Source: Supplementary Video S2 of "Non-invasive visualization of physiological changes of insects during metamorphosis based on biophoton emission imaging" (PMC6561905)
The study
The authors image the spontaneous ultra-weak light (biophoton emission) given off by the swallowtail butterfly Papilio protenor during larval-pupal metamorphosis, using a cooled CCD camera in a light-tight dark box. This light is thought to come from metabolic reactions, especially those involving reactive oxygen species. It is not luciferin-luciferase bioluminescence, and no dye, marker or excitation light is mentioned.

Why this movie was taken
To compare four independent untreated animals (panels #1 to #4) under the same conditions. Each pre-pupa is fixed on black paper at 25 °C. Pseudo-colour shows emission intensity; no colour bar is visible, but the colours appear to run from dark blue (low) to red (high). Each image is a 5 min exposure. The printed clock runs from -9 hr to 4 hr, with 0 hr being pupal ecdysis, when the old larval skin is shed; the shed shell can stay near the tail. No scale bar; the camera field is 75 × 75 mm, though cropping of the panels is not stated. The bright strip at each panel's left edge is not explained.

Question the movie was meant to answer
Where and when does light emission from the body change around pupal ecdysis, and how similar are the four animals?

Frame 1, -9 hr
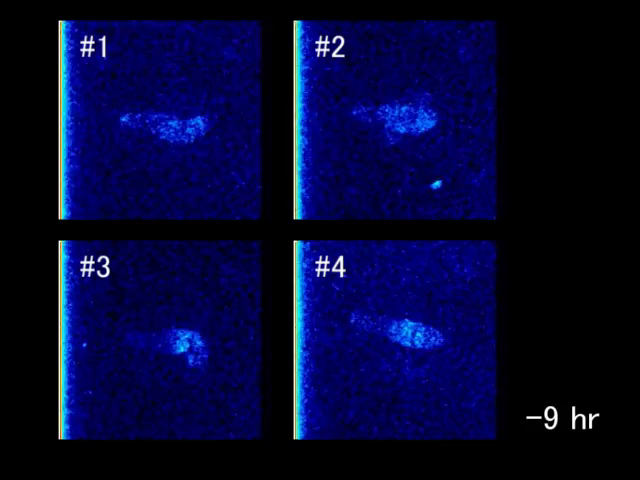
Each panel shows one living *Papilio protenor* pre-pupa, a caterpillar that has stopped feeding and is preparing its pupal body inside the larval skin. In moulting insects generally, ecdysteroid hormones make the epidermis detach from the old cuticle and secrete a new one. Peptide hormones then trigger the muscle contractions that shed the old skin, and the soft new cuticle is hardened by oxidative cross-linking of catechols into quinones. Mitochondrial respiration and these oxidations can generate reactive oxygen species. When these attack lipids and proteins, they leave excited carbonyls and singlet oxygen, which release a few photons as they relax. The movie asks where and when that oxidative glow changes around ecdysis, and whether four animals agree.

Nine hours before ecdysis, all four animals already emit weakly above background, consistent with basal oxidative metabolism. The broad part of the body glows more than the narrow end, which is probably the tail. This may reflect more tissue there, higher activity, or less absorption by the overlying cuticle. Animal #3 emits mainly from a compact, bent region, while the others glow along more of their length, so posture or stage may differ. The isolated spot beside #2 and the edge strips lie off the bodies and cannot be read as body emission.

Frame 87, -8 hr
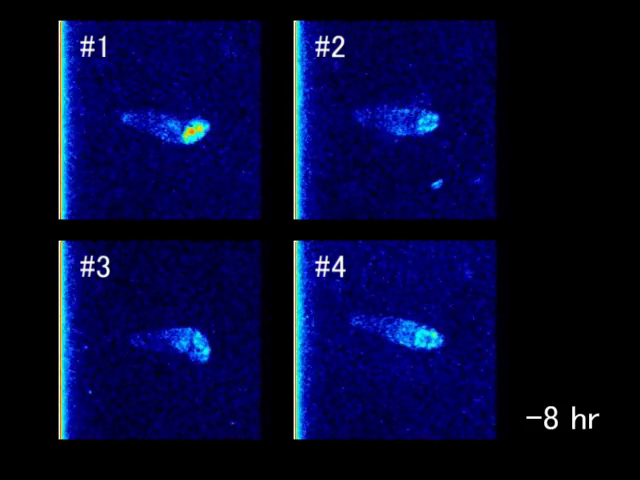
Over roughly an hour and forty minutes, oxidative emission rises and concentrates at the broad end of all four pre-pupae, probably the head and thorax, while the narrow end stays near its basal glow. Animal #1 leads: its emission builds steadily into an intense focus. Animals #2 and #4 brighten more modestly near the same end, and #3 does so along its bent tip. The animals therefore agree on location but differ in strength or timing.

A local rise argues against a uniform increase in whole-body respiration. In Lepidoptera, the head and thorax house the developing wings, legs and mouthparts, whose epidermis secretes pupal cuticle before ecdysis. Biosynthesis, respiration or early catechol oxidation there could generate more excited products. The gradual build-up suggests sustained chemistry rather than a brief muscle contraction, although thinning or loosening of the overlying larval cuticle could also let more light out. Animal #3 now emits farther along its body, which weakens the earlier suggestion that it is at a different stage.

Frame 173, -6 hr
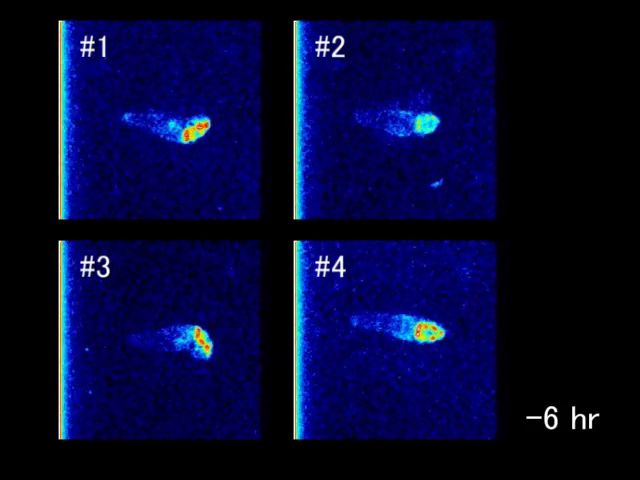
Oxidative emission keeps climbing in the probable head and thorax, and animals #3 and #4 now approach the intensity #1 reached earlier. Their delay therefore looks largely like timing, whereas #2 brightens only modestly and may be late or simply a weaker emitter. The abdomen stays near its basal glow, so the response remains regional.

The active zone in #4 ends abruptly at its rear border, and its strongest foci lie around a dimmer centre. In #1 and #3 they form an elongated band. This suggests discrete body regions, perhaps thoracic epidermis and developing appendages laying down pupal cuticle, with respiration or catechol oxidation supplying excited products. Local thinning of the old cuticle could produce similar patches.

Animal #4 also swings its body and later partly returns, so its muscles remain active. Because its glow rises even while its posture holds steady, movement or viewing angle alone cannot explain the increase.

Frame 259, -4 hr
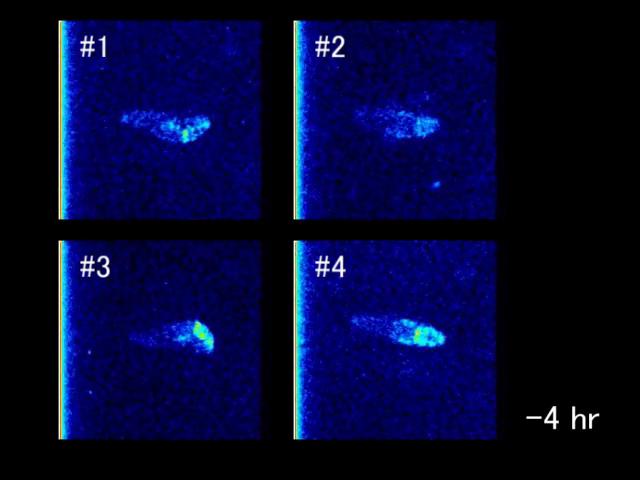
The oxidative burst at the probable head and thorax is now subsiding in all four pre-pupae, about four hours before ecdysis. It fades gradually: #1 and #2 dim first, #4 follows, and #3 holds its intense band longest. The abdomen changes little, so #2 loses about half of its front-to-rear contrast. Because #2 fades in step with the others without a late peak, it looks like a weaker emitter rather than a delayed animal.

A regional process is therefore switching off while basal metabolism continues. Perhaps the epidermis is finishing a bout of cuticle synthesis or oxidation, or antioxidant defences are catching up. In other moulting insects, ecdysteroid falls before ecdysis, which could time such a shutdown, but hormones are not measured here. The fall also argues against progressive thinning of the old cuticle as the sole cause, though altered absorption remains possible. In #4, a band at the active zone's rear border outlasts the front, suggesting that neighbouring tissues wind down at different times.

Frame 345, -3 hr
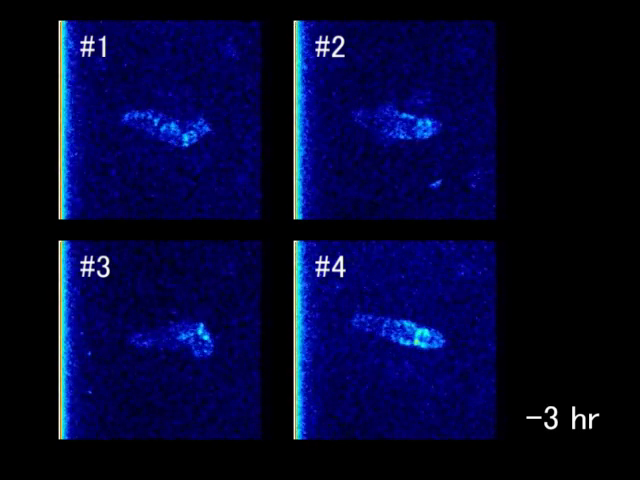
The regional oxidative burst is now nearly spent, leaving the pre-pupae close to their basal glow about two hours before ecdysis. Animal #3 loses its intense band within roughly the first 45 minutes of this interval and then levels off, while #1 dims more gradually and #2, already low, barely changes. Production of excited molecules therefore probably falls back toward resting metabolism rather than stopping, because every body still emits along much of its length.

The shutdown is not uniform. The band near the rear of #4's active zone remains its strongest source as the tissue ahead of it dims, and #1 and #3 keep weak foci near their bends. Neighbouring thoracic epidermis or appendages may be finishing cuticle work at different times, although folding could also stack more emitting tissue there. #4, not #3, now holds its peak longest. None of the animals shows a shed skin, so this decline precedes ecdysis.

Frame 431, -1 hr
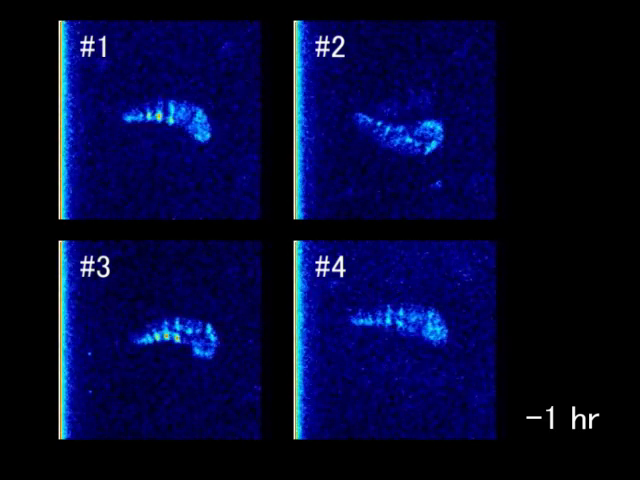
About 25 minutes before ecdysis, late in the hour the clock labels -1 hr, the pre-pupae enter a new phase: oxidative emission rises in the abdomen, in a pattern that repeats along the body like its segments. Animals #1 and #3 develop a row of intense foci along one side, #4 shows weaker cross-bands and #2 only modest spots. The probable head and thorax of #1 and #2 also brighten more mildly, and in #2 they still outshine the abdomen, so part of the rise is more general. Faint banding appears earlier in #1, but the strong foci arise abruptly late in the interval, as all four animals change posture and mostly arch. #4's persistent front band fades into a more even glow.

In other Lepidoptera, ecdysis-triggering hormone helps start pre-ecdysis behaviours [PMC8339065], which in one moth include rhythmic flexing of the abdomen [PMC8950211]. Similar contractions here could raise mitochondrial respiration and reactive oxygen production at repeated sites. Oxygen entry at the spiracles, oxidation at segment borders, or stretching and folding that lets more light out could also contribute. No shed skin is visible yet, so this probably represents preparation for ecdysis.

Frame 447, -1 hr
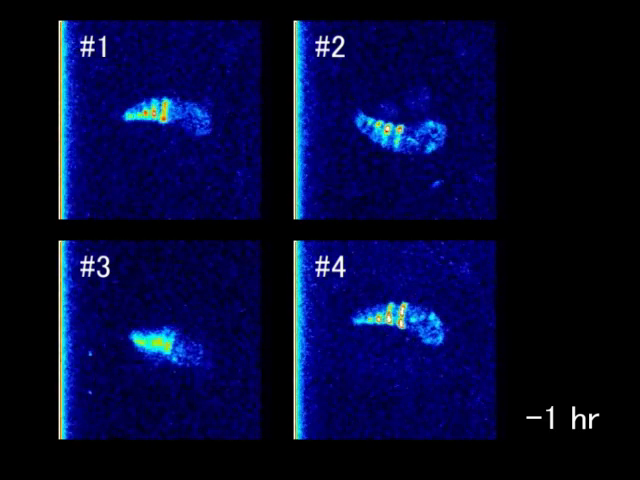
The segmental abdominal burst now spreads to all four pre-pupae, and #3 appears to be moving toward ecdysis first. Animals #1 and #3 strengthen their foci first, #4 follows and now matches or exceeds them, and #2 joins more gradually. Because #2 now makes intense foci too, its earlier weakness was not a general inability to emit strongly. The probable head and thorax stay comparatively dim, so this is not a return of the first burst.

The repeated foci and cross-bands fit oxidation at segmental sites, perhaps around spiracles or where the old cuticle detaches, with contracting muscles adding respiratory demand. In #3, the foci then merge into a continuous abdominal glow as its curled front straightens and the body appears shorter. #1 begins a milder merging. Strong peristalsis could smear discrete sources during each 5 min exposure, and old skin sliding tailward could bunch emitting material. #3's sharp bright-dim border could be the edge of that skin, but completed shedding is not yet clear.

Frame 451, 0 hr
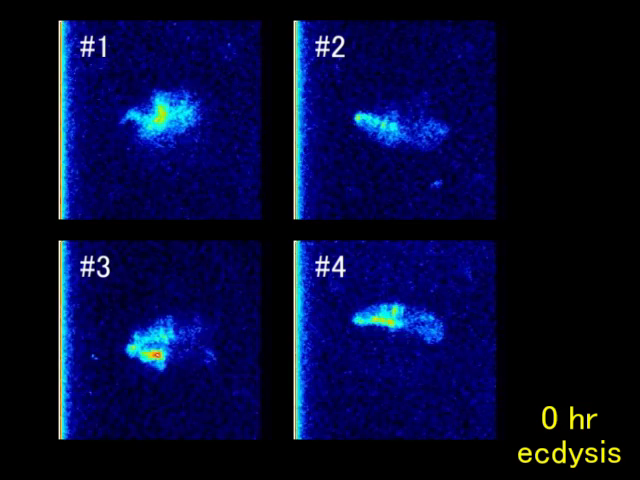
The animals are now entering ecdysis, though not in perfect step. In #2 and #4, the segmental foci dissolve into a continuous abdominal glow while the probable head and thorax stay dim, repeating the stage #3 passed through earlier. Peak intensity falls as the foci merge, which fits abdominal peristalsis spreading fixed sources during each 5 min exposure, though the oxidation itself may also be redistributing.

Animals #1 and #3 have gone further. #1 becomes a broad, diffuse patch around a still-narrow tail tip, and #3 splits into two lobes with one intense focus, leaving only faint light where its front lay. Both probably writhe about an anchored tail while working the old skin backward. Muscle respiration, or fresh cuticle exposed to oxygen, could sustain their emission, but no separate shed skin is resolved.

The bright-dim border in #2 and #4 lies where their foremost abdominal bands were, so #3's similar border more likely marked a body-region boundary than a skin edge.

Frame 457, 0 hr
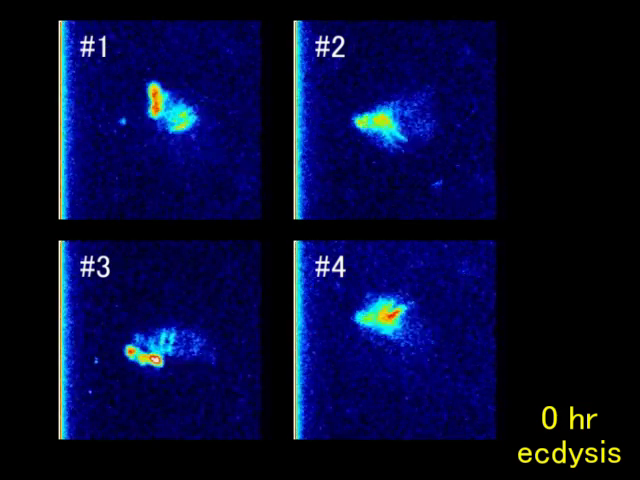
Animals #1 and #3 have probably now freed themselves from the larval skin, while #2 and #4 enter the vigorous writhing phase those two passed through earlier. In #3 an intense, compact strip lies at the tail beside a dimmer body with faint segment-like bands. In #1 a similar strip adjoins a rounded, weaker patch. The strips are probably the crumpled shed skins, though a folded, strongly emitting abdomen remains possible, especially in #1. Residual moulting fluid and oxidative enzymes exposed to air could keep a skin glowing without living muscle, and bunching would concentrate that light.

#3's strip sits where its intense focus was, so that focus was more likely gathering skin than fresh pupal cuticle or muscle, as I suggested earlier. A spot remains where #1's tail tip lay, perhaps residue from a lost anchorage.

#2 and #4 keep their tails in place while their forebodies blur into a fan, consistent with swinging during exposure. Their rear emission strengthens, perhaps as old skin bunches backward.

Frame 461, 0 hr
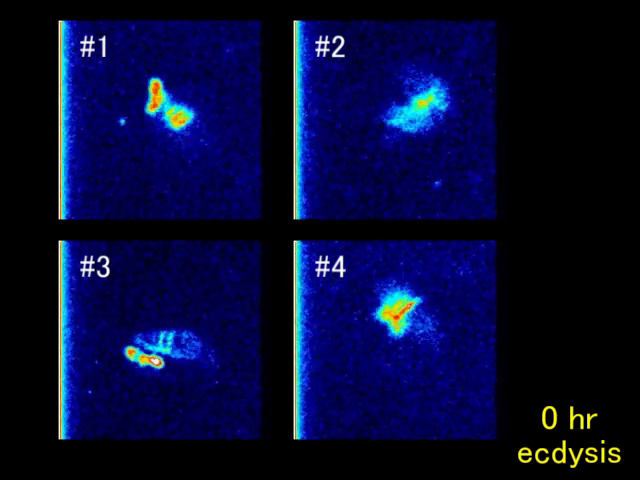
Animals #2 and #4 are now shifting or rotating their rear bodies, so the tail anchorage seen earlier has probably given way. Between consecutive images, #2's whole glow moves forward from its former tail position and its rear focus weakens, while #4 draws in its tapered tail and keeps an intense oblique streak. Strong abdominal twisting that works off bunched skin would explain this. Dimming in #2 may largely be light smeared by movement during the exposure, not less oxidation.

Animal #3 has settled: its body becomes a sharper, pupa-like oval with faint abdominal bands, separated by a dark gap from the unchanged, intense strip. This strengthens the shed-skin reading and suggests that oxidation in the skin or its residual fluid outshines the resting pupa. The bands may be exposed segment borders.

In #1, the patch beside the strip grows compact and nearly as intense. Reduced writhing or a contracted abdomen could concentrate its light, so which part is skin remains uncertain there.

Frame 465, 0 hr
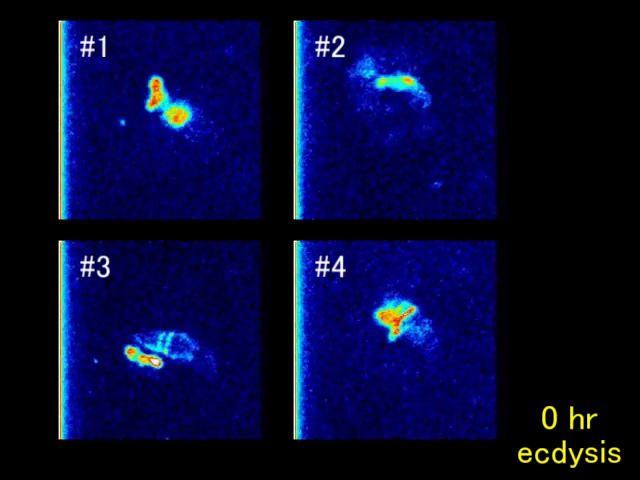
Animal #2 is probably working free of its larval skin. Between consecutive images, its diffuse glow condenses into a narrow strip with an intense focus near each end, a faint lobe beyond one end and a faint curved tail at the other. This resembles the strips left by #1 and #3, so it is probably bunched skin, with dim pupal body beside it. A contracted abdomen is still possible, because the strip has moved with the animal and no dark gap separates it from a pupa. The peak recovers as the source sharpens, which supports smearing rather than lost oxidation as the reason for #2's earlier dimming.

Animal #4 keeps its intense branched streak while a neighbouring dim lobe becomes clearer, perhaps the forebody emerging as skin gathers behind it.

#3 holds its bright strip and shows several abdominal bands and a rounder outline at one end, suggesting a pupa that moves little. #1 barely changes: its patch rounds up, still without a clear pupal outline.

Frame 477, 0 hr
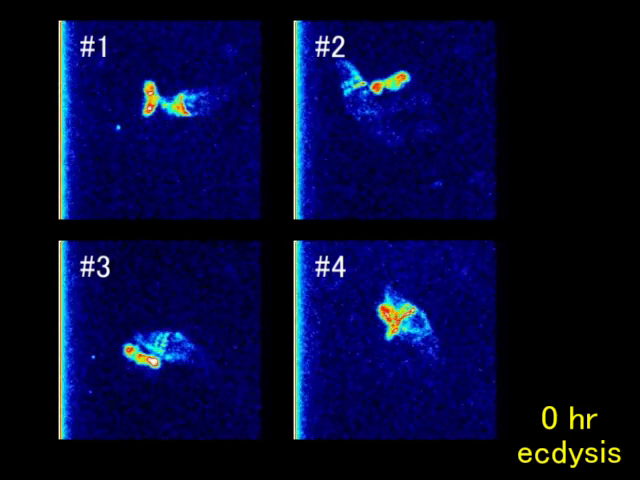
Animals #1, #2 and #4 now seem to be calming after the struggle out of the larval skin, so pupal bodies become distinguishable from the stronger sources beside them. In #2 the change comes abruptly and then holds: the faint lobe sharpens into a banded body with a dim outline, and a narrow dark gap separates it from the intense strip. This strengthens the shed-skin reading and weakens the contracted-abdomen alternative I kept open for #2.

In #1, the round patch becomes a tapered, sharp-edged wedge with dim tissue extending ahead, so it is probably the pupal abdomen, still joined to or touching the skin. #4's dim lobe gains a curved border beside its branched streak, though skin and abdomen still overlap.

The bands may mark segment borders where telescoped, still-soft cuticle is oxidising. The strips in #1 and #4 sharpen and peak higher, through either less motion blur or continuing oxidation. #3's bands soften slightly, perhaps from a small movement, while its skin stays bright.

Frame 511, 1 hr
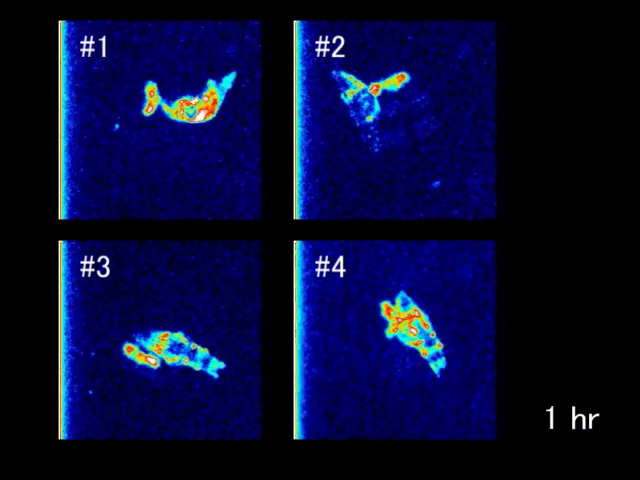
The new pupae now begin a strong oxidative phase of their own, probably the tanning of the exposed cuticle. In other insects, bursicon released around ecdysis promotes this hardening, as phenoloxidases or laccases convert catechols into cross-linking quinones. Such chemistry could produce the excited molecules here.

Animal #1 rises fastest and highest, with intense foci around its middle body. #3 and #4 brighten in parallel with discrete spots, while #2 lags, gaining only an outline and a row of faint spots. The glow extends forward into the once-dim forebody and reaches #1's tapered tip last. The forked ends of #3 and #4 are probably the paired head projections of *Papilio* pupae.

The foci may mark cuticular ridges, appendage borders or spiracles. Bodies hold position while brightening, so reduced blur alone is unlikely. The adjacent strips change little, supporting the shed-skin reading even in #1 and arguing against a camera-wide gain change. Respiratory recovery from ecdysis could contribute, but the sustained rise favours cuticle chemistry.

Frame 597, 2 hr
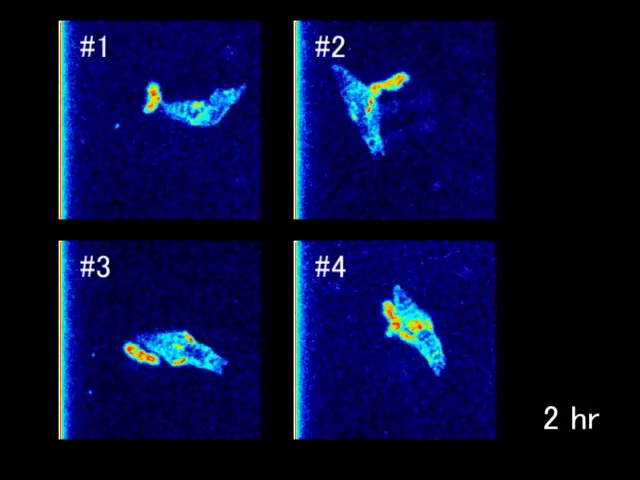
The new pupae carry their oxidative burst through its peak and then shut much of it down over the next hour and forty minutes. Animal #1, first to rise, lights up to its head, peaks about 1.5 hr after ecdysis and fades first, losing about half of its body signal. #2 catches up as its dim forebody fills in and a long band brightens along one side, so its lag was partly timing, though it still peaks lower and last, near 1.9 hr. #3 and #4 peak in between and decline together.

The fade is gradual and regional. Abdomen and head dim earlier, while the mid-body holds out: a focus in #1, a cross-band in #4, two marginal foci in #3 and the band in #2. These may be wing-case borders or ridges where thicker cuticle tans longest. Phenoloxidase substrates may be running low, or respiration may be recovering. Light absorption by darkening cuticle is less likely, because another animal of this study photographed in visible light stays green-yellow at this age, and the related *Papilio xuthus* fixes its pupal colour only by about 10 h [PMC8852814].

The shed skins fade less than the bodies and now outshine most of each body, so the fall is not camera-wide. Residual oxidation probably continues there without living control.

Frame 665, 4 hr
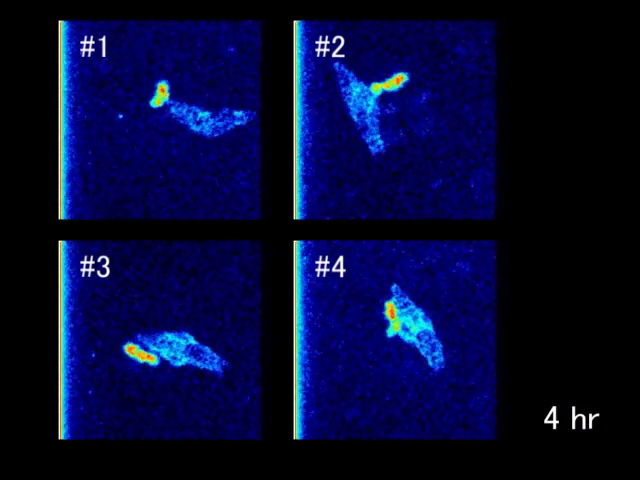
The new pupae are finishing their post-ecdysis oxidative burst and returning to a low, fairly even glow. The decline is gradual: #1's mid-body focus fades first, #3's marginal foci and #4's cross-band follow, and #2's side band lingers longer. #3 and #4 still keep a slightly brighter mid-body. Catechol oxidation in the cuticle is probably slowing while basal respiration continues. Masking by dark cuticle remains a weaker explanation, because the animal photographed in visible light is still largely green-yellow at about 4 hr.

The shed skins remain strong with only modest dimming, consistent with leftover enzymes or moulting fluid oxidising without living control. Because #2's band and part of #4's branched streak fade while the skin persists, they were probably pupal tissue, so I likely assigned too much of #4's streak to skin.

Animal #1 swings about its tail, probably by abdominal wriggling. Its skin and the isolated spot shift too, so that spot may be still connected, perhaps by silk, or the mount may have moved.

Overall, the four animals share the sequence of regional bursts, but differ in timing and strength.

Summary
Pupal ecdysis replaces the larval skin with a new cuticle, and respiration and oxidative cuticle chemistry can leave excited molecules that emit photons. At -9 hr all four animals glow weakly. From about -8 hr, emission rises in the broad end, probably head and thorax, peaks between about -6 hr (#1) and -5 hr (#3), then subsides by about -3 hr, perhaps as a bout of cuticle synthesis ends; #4 keeps a local band longest. In the last half hour before ecdysis, segment-like foci appear in the abdomen, consistent with muscle activity or oxidation at segmental sites, with a milder rise at the front. Near 0 hr these merge and the bodies blur and shift as the animals probably work off the larval skin. Intense compact strips, probably bunched skins, then lie beside dimmer, banded bodies. From about 1 hr the pupae brighten more strongly than in either earlier stage, with the mid-body prominent, which suggests cuticle tanning; the burst peaks between about 1.5 hr (#1) and 1.9 hr (#2) and fades by 4 hr to a low, fairly even glow, while the skins remain bright. Neither the chemistry nor the hormones are measured here.

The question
Emission changes in three stages: the probable head and thorax before ecdysis (-8 to -4 hr), mainly the abdomen around ecdysis (the last half hour before 0 hr and the minutes after), and the new pupal body afterward (rising near 1 hr, fading by 4 hr). The animals share this order but differ in strength and timing. Their first peaks spread over about an hour, while the passage through ecdysis and the last peak differ by less than half an hour; #2 emits most weakly in the first and last bursts, and #1 and #3 move through ecdysis ahead of #2 and #4. The movie answers where and when clearly at regional scale, and similarity only partly: four animals, no intensity scale, and possible alignment to ecdysis. The hourly clock is coarse, but the 5 min images resolve the order. The -9 and -3 hr frames show low emission, the 0 hr frames show abdominal emission and then strips beside bodies, and the 4 hr frame shows the final contrast. The cause of the light remains unanswered.

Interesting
The probable shed skins outshine the pupae at 4 hr. Leftover enzymes or moulting fluid may keep oxidising without living control. I am fairly sure the strips are largely skin, because another animal photographed in visible light carries its crumpled skin at the tail in the same way; I am less sure of the chemistry. Image isolated skins in air and nitrogen, with and without phenoloxidase inhibitors.

Abdominal foci repeat like segments within about half an hour of ecdysis. They could mark spiracles, contracting muscle or detaching cuticle. The pattern becomes clear in all four animals, earliest in #1 and #3, but the source is uncertain. Register emission with infrared images, and compare injected ecdysis-triggering hormone with muscle paralysis.

The post-ecdysis burst fades last in mid-body spots, bands or edges: a focus in #1, marginal foci in #3, a cross-band in #4 and a side band in #2. Wing-case borders or ridges may tan longest. I am moderately sure of the regional delay and unsure of the structures. Darkening cuticle probably explains little, since the photographed pupa stays largely green-yellow at about 4 hr. Measure reflectance, local hardness and phenoloxidase activity at matched times, and block bursicon signalling.

